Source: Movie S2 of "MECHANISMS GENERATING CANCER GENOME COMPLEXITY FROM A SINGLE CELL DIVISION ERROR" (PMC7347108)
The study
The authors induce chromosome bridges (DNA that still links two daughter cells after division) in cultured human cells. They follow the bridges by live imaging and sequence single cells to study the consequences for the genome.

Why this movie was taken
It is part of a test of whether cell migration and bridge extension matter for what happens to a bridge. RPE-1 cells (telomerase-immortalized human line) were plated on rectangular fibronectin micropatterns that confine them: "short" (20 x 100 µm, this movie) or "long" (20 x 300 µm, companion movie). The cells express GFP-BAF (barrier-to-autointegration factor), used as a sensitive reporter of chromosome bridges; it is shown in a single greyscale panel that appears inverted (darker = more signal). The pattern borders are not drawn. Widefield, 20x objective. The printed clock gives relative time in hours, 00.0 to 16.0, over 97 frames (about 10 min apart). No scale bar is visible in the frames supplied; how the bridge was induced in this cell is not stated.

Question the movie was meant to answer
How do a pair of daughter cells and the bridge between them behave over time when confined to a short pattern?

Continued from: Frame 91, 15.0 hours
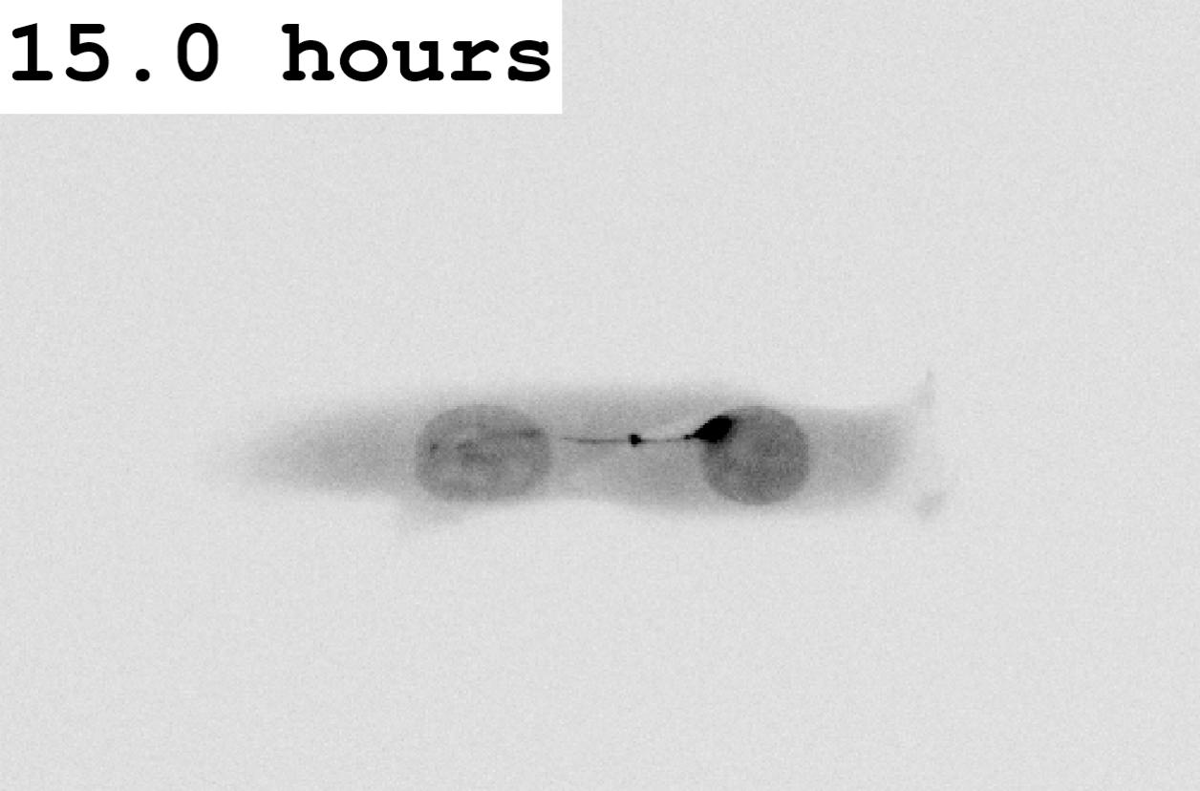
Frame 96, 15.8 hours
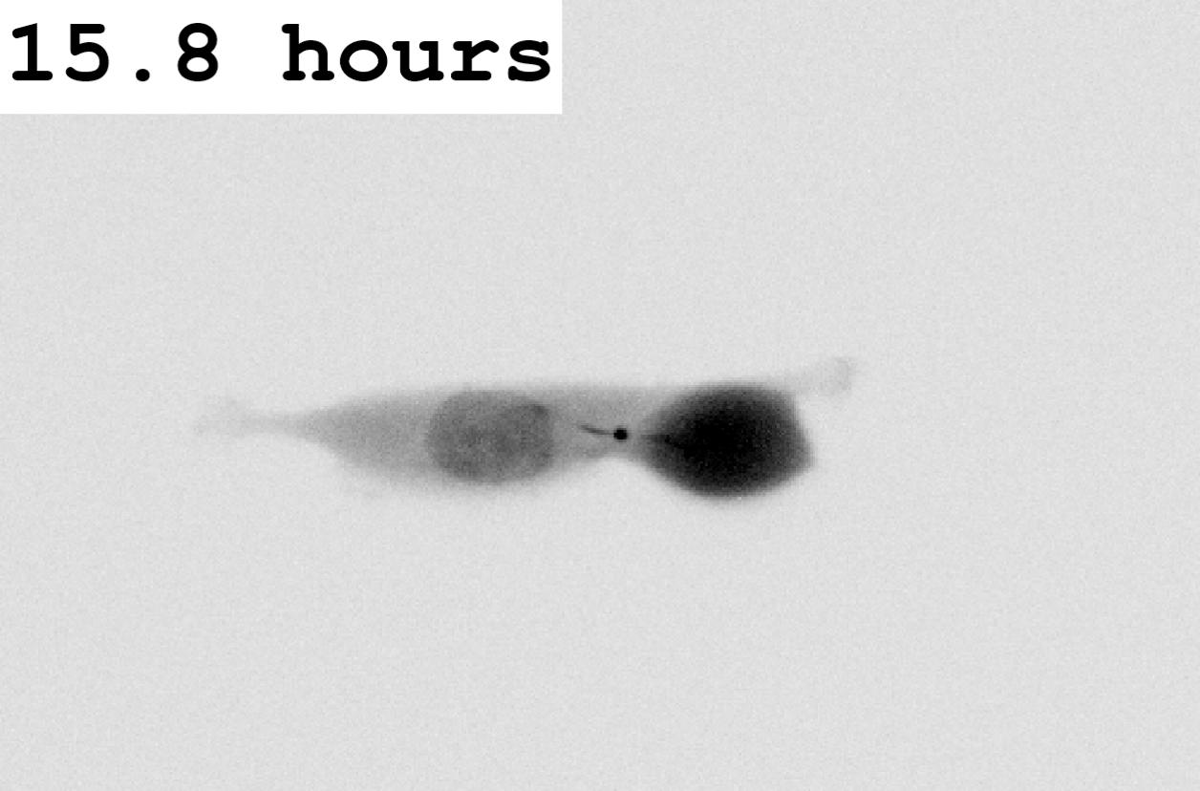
The sister is probably entering her own mitosis, about 14.5 hours after the division that made her, while the first daughter stays flat and in interphase. GFP-BAF in the sister's nucleus has risen since 15.0 hours, and the nucleus shrank from 15.5 hours. By 15.7 hours her outer end had drawn in and BAF-rich indentations flanked the nucleus, perhaps prophase centrosomes pulling on the envelope. Within 10 minutes she was a compact body, probably from adhesion loss and cortical actomyosin tension. Her saturating signal partly reflects thickness, so envelope breakdown cannot be seen, and a dying cell could also round up.

On her side the bridge was still present at 15.7 hours: the bulb shrank from 15.3 hours, moved over her nucleus and became beads linked to the dot. BAF release as mitosis approached, or repair, could explain the shrinkage. On the first daughter's side the strand faded at 15.3 hours and since 15.5 hours has stopped about 3 µm short of her nucleus, although it ran into that nucleus at 14.8 hours. A break there and a segment too thin to detect are both possible.

The dot now sits at the waist. Rounding of only one cell fits the separate cytoplasms inferred earlier. A flared arm running past the sister is probably the first daughter's.

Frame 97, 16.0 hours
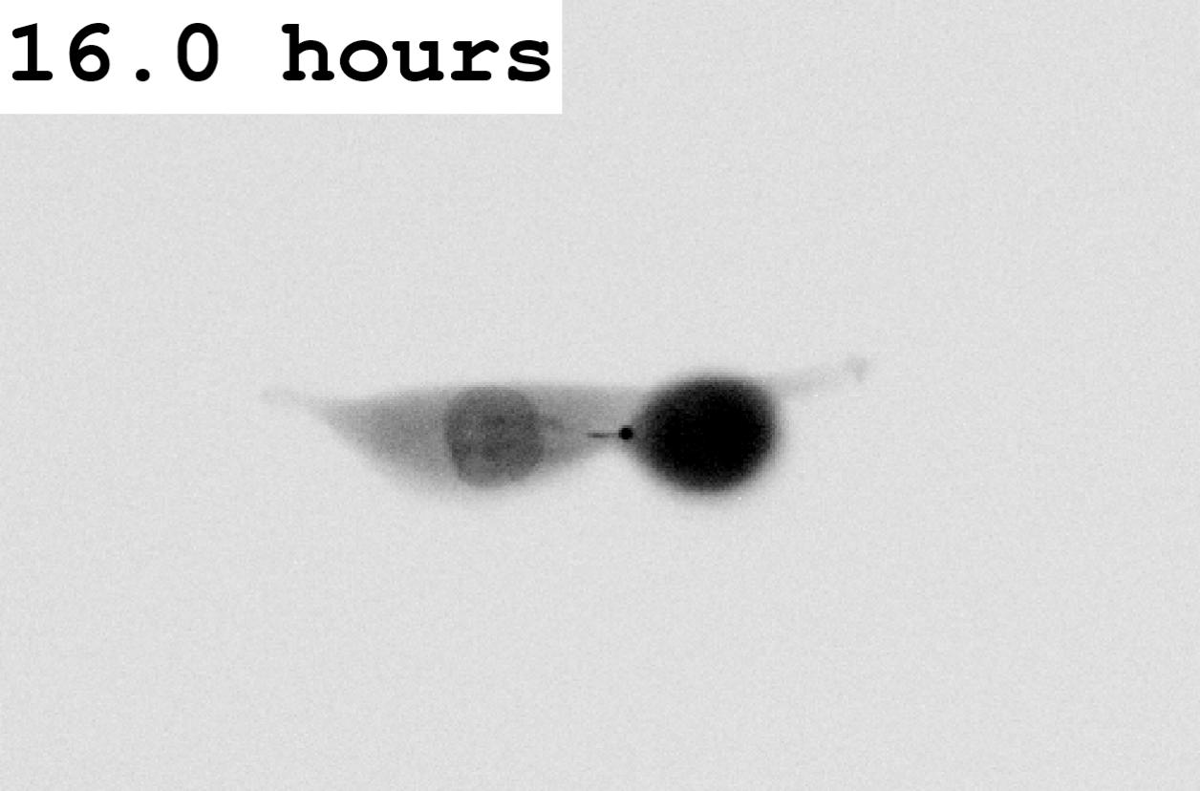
The sister has finished rounding into a near-sphere, strengthening the case for mitosis, although no division is seen before the movie ends and death remains possible. Her angular outer end drew in toward the GFP-BAF dot, which barely moved and now sits against her surface. This suggests that the dot is anchored where the cells meet, perhaps at a midbody.

The first daughter also pulled in her tail, and her nucleus became narrower and slightly denser. Retraction and thickening probably explain this, though early mitotic entry cannot be excluded. Her thin arm past the sister persists.

On the first daughter's side the strand is straight beside the dot but still ends short of her nucleus, with only a faint patch at the nuclear rim; the sister's thickness hides the other side. The bridge may therefore have broken near the first daughter's nucleus, or its last stretch may be too thin to see. Up to 14.8 hours a strand could still be traced between both nuclei, about 12.5 hours after it was first seen and through repeated stretching and slackening. This supports the idea that limited separation spares bridges, but one pair cannot establish it.

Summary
One RPE-1 cell rounded up by 0.8 hours, divided, and by 1.8 hours had two nuclei, which a GFP-BAF strand visibly joined by 2.3 hours. Each daughter migrated by extending a front and retracting a rear, probably through adhesion turnover and actomyosin contraction. Fronts repeatedly stalled at similar places, probably the strip's limits, and the cells then reversed or followed one another. The bridge therefore went through cycles: stretched by 2.7 hours, slack by 4.3, folded as the daughters passed each other near 5.8, re-stretched by 7.3, folded again during a second exchange near 10.2, drawn out near 11.3, slack at 12.0 and furthest extended around 14.0. Its chromatin apparently gathered into a thick clump when slack and thinned when pulled. GFP-BAF flared on the sister's side at 8.5 hours and formed a lasting bulb there from 13.8 hours, probably reporting local envelope rupture. As the bulb formed, the sister's cytoplasm lost about a third of its GFP-BAF and the first daughter's did not, so their cytoplasms were probably already separate. From 15.5 hours the sister's nucleus shrank and she rounded up, probably entering mitosis, while the first daughter remained in interphase.

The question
On the short pattern the daughters stayed close, reversed often and exchanged ends twice, and their bridge was stretched only intermittently, to at most about 45 µm between nuclear centres. A strand could be traced between both nuclei as late as 14.8 hours, about 12.5 hours after it was first seen. In the long-pattern companion movie the nuclei moved about 190 µm apart and the bridge was broken by 4.2 hours on that movie's clock, less than 3 hours after division; its two ends stayed visible and one retracted and coiled. Nothing like that recoil occurs here. Continuity at the end is nevertheless unproven: from 15.5 hours the strand stops about 3 µm short of the first daughter's nucleus, and the rounded sister hides the other side. The contrast fits the idea that limited extension spares bridges, but one pair per pattern cannot show it.

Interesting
1. The sister's side of the bridge showed a brief GFP-BAF flare at 8.5 hours and, near maximum separation, a bulb lasting over an hour that drew BAF from her cytoplasm. Tension may rupture the envelope there, with slower repair the second time. Confidence is moderate to high that BAF was recruited to exposed DNA at the bulb, as in other work [PMC8053085], and lower for the brief flare, where bunched chromatin could look similar. Imaging cytoplasmic cGAS or a nuclear-import reporter with ESCRT-III would test this.

2. The loss of BAF from one cytoplasm only suggests that abscission was complete by 13.8 hours, or the canal nearly closed, while DNA still linked the nuclei. The dot persisted through both exchanges, lay where a pale seam met the bridge and stayed put as the sister rounded, so bridge chromatin may gather at a midbody there. Confidence is moderate for separate cytoplasms and gathered chromatin, and low for a midbody. Photobleaching cytoplasm in one daughter and labelling DNA, tubulin and CEP55 would test this.

3. The sister rounded while still apparently bridged on her side, and the first daughter did not. Unequal DNA inheritance or damage might desynchronize them, though ordinary sister variability is equally plausible, so confidence is low. Longer imaging with FUCCI and 53BP1 reporters, against unbridged sisters on the same pattern, would test this and show whether the gap beside the first daughter's nucleus is a break.

